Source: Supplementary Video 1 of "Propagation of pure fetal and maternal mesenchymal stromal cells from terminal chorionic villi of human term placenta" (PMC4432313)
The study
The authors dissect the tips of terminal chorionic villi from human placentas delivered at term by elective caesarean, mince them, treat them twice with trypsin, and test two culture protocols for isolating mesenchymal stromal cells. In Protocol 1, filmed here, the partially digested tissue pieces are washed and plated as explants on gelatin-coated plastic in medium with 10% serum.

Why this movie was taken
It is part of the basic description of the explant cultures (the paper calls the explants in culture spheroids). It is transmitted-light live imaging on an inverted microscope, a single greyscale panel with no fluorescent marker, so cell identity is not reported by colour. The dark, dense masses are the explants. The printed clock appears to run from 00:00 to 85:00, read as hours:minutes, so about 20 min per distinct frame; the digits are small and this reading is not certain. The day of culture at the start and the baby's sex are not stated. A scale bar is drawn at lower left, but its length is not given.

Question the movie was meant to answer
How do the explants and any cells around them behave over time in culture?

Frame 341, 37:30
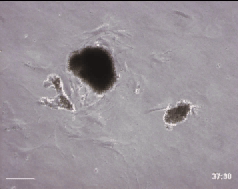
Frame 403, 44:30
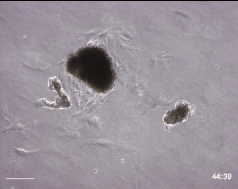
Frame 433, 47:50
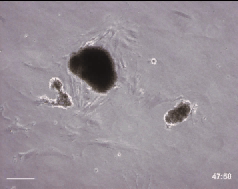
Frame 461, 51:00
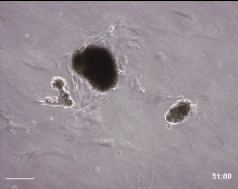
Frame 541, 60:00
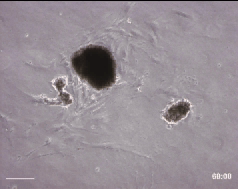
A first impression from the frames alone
Cell alignment outlasts the strip's grip, as if a temporary tension line left a lasting track. Seen: an arc joins the strip's sharp corner to the large explant's lower tip at frame 341. The corner blunts and draws back from about frame 373, yet by frame 403 a bundle of spindles runs along nearly that axis. Obliquely aligned spindles are still there at 438, 599 and 657, many hours after release. Established: fibroblast-like cells align along tension and aligned matrix. Inference: the early pull may have aligned cells or the matrix they laid down, and later cells kept that direction. This goes beyond the notes' point that the cells have their own adhesions, because it proposes that a short mechanical event set long-term sheet architecture.

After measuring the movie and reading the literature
Aligned cells near explant; no tension memory shown
A slanted bundle of crawling cells does appear beside a placental tissue piece and is still there a day later, but no pull was seen, the alignment did not fade from the supposed release, and an isolated piece in another film shows equally long-lived aligned cells without any neighbouring strip.

What cannot be tested comes first. These movies show neither force nor matrix, the event happened once, and no controlled release exists. A cause for the alignment is therefore inferred, whichever reading is preferred.

Two placental explants lie side by side, a large mass and a thin strip. The first reader saw a line join the strip's corner to the large explant's tip, saw the corner blunt, and saw cells stay aligned along nearly that line for many hours. The proposal was that a brief pull left a lasting track.

The cells are there. An arc at about 30 degrees appears around frames 319-341, and slanted spindles are visible through 657. Beside the arc line no such axis exists at frames 230-290, apart from a weak hint at 200-230, and it is clear from 330. The objection that the axis came first therefore largely fails.

The pull is not shown. The gap between dark corner and tip stays at 33-35 pixels during the arc and changes by only a few pixels later. The bright rim appears to withdraw about 5 pixels by eye; tracking it failed, so a soft recoil remains possible.

The timing fits poorly with memory. Order nearly vanishes at frames 370-390, recovers, and peaks at 560-600, about a day after blunting. It stays weak on the arc line itself, and a band farther out turns to the bundle axis only at 520-600. Some cells move along the bundle: 6 of 30 lane-time windows show it clearly, all toward the lower left, while the outermost lane shows none.

The available control is one isolated spheroid with no strip. There 72 of 134 tiles keep one direction for at least 20 hours, or 26 of 134 at a stricter threshold, and straight bundles are visible. A strip is thus not needed for long-lived alignment. This does not prove that it played no part in Video 1.

Evidence against my reading is real. In Video 1 the strip side is more persistently ordered, 31 of 45 tiles against 24 of 85 elsewhere, and 3 of the 6 tiles with long off-bias alignment lie in the bundle. The strip side also includes strip edges and runs older than the arc. Crowding, my first mechanism, showed no correlation with order in 14 time bins and is dropped.

The best-supported reading, at about 0.75, is ordinary spindle-cell outgrowth that needs no strip tension; whether neighbours, gap geometry or a pioneer cell sets the axis is untested. The nearest opened paper describes contact-driven fibroblast alignment. The source shows similar streams in Figure 3a but does not discuss them. The description stands in part; the mechanical-memory explanation is not supported.

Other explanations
(a) Lasting matrix or tension track from the strip's pull, about 0.06. For: the arc precedes the bundle on a similar axis; strip-side tiles are more ordered than the rest (31/45 vs 24/85). Against: no shortening of the gap (rim recoil unmeasured); order nearly vanishes then peaks a day later, and is weakest on the arc line itself; similar persistence without a strip. Untested: force and matrix.
(b) Pioneer-cell following or self-made guidance without tension, about 0.3 as a contributor within the main explanation. For: the arc becomes one of the first spindles; motion along the axis. Not separable from neighbour alignment here.
(c) Geometric guidance by the gap between two tissue masses, about 0.25 as a contributor. For: the strip side is the more ordered side. No test available.
(d) Purely tangential order around the explant, weak as a sole cause: among tiles with runs of at least 8 h, 59% of 83 (Video 1) and 40% of 114 (Video 2) lie within 30 deg of tangential (before bias subtraction).
(e) Optical shading, <0.03 for the bundle: bias axis about 145 deg, nearly perpendicular.

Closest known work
Nearest: PMC10878985 (opened), where fibroblast contact and avoidance of overlap give nematic cell order that then aligns the matrix. Same: cells align without an external pull. Differs: confluent dermal/keloid cells, matrix imaged.
PMC5635002 (opened): cell-pair traction leaves collagen bundles after force is removed. Same: residual track idea. Differs: 3D collagen, matrix imaged, controlled release.
PMC8956187 (opened): migrating cells align collagen and reinforce their own direction, including cells leaving spheroids. Differs: fibrosarcoma cells in collagen.
PMC4432313 (opened, source): Fig 3a shows similar aligned outgrowth.
PMC7552701 (abstract only): micropatterned decellularised matrix guiding alignment.
Left as new: only the single unexplained sequence arc, corner blunting, then bundle, with no demonstrated causal link.

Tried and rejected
Fixed-region structure tensor: dominated near the explant by halo and fan cells; replaced by a line filter in bands. First persistence statistics: contaminated by shading bias; redone with empty-field subtraction and two thresholds. Bundle tiles with late runs hold 20.7-30 h at S>0.12 but 8.7-17 h at S>0.18, so persistence length depends on threshold. Bright-rim corner tracking: failed, not used. Crowding as the cause: no correlation, dropped. My earlier wording that the bundle is a stream with changing members is narrowed: motion is clear in 6 of 30 windows only. Pre-existing substrate mark: faint stripes from about frame 200 in one kymograph, but scattered cells rather than a line in high-gain frames, and no axis at 230-290. Literature searches did not find the exact strip-release event.

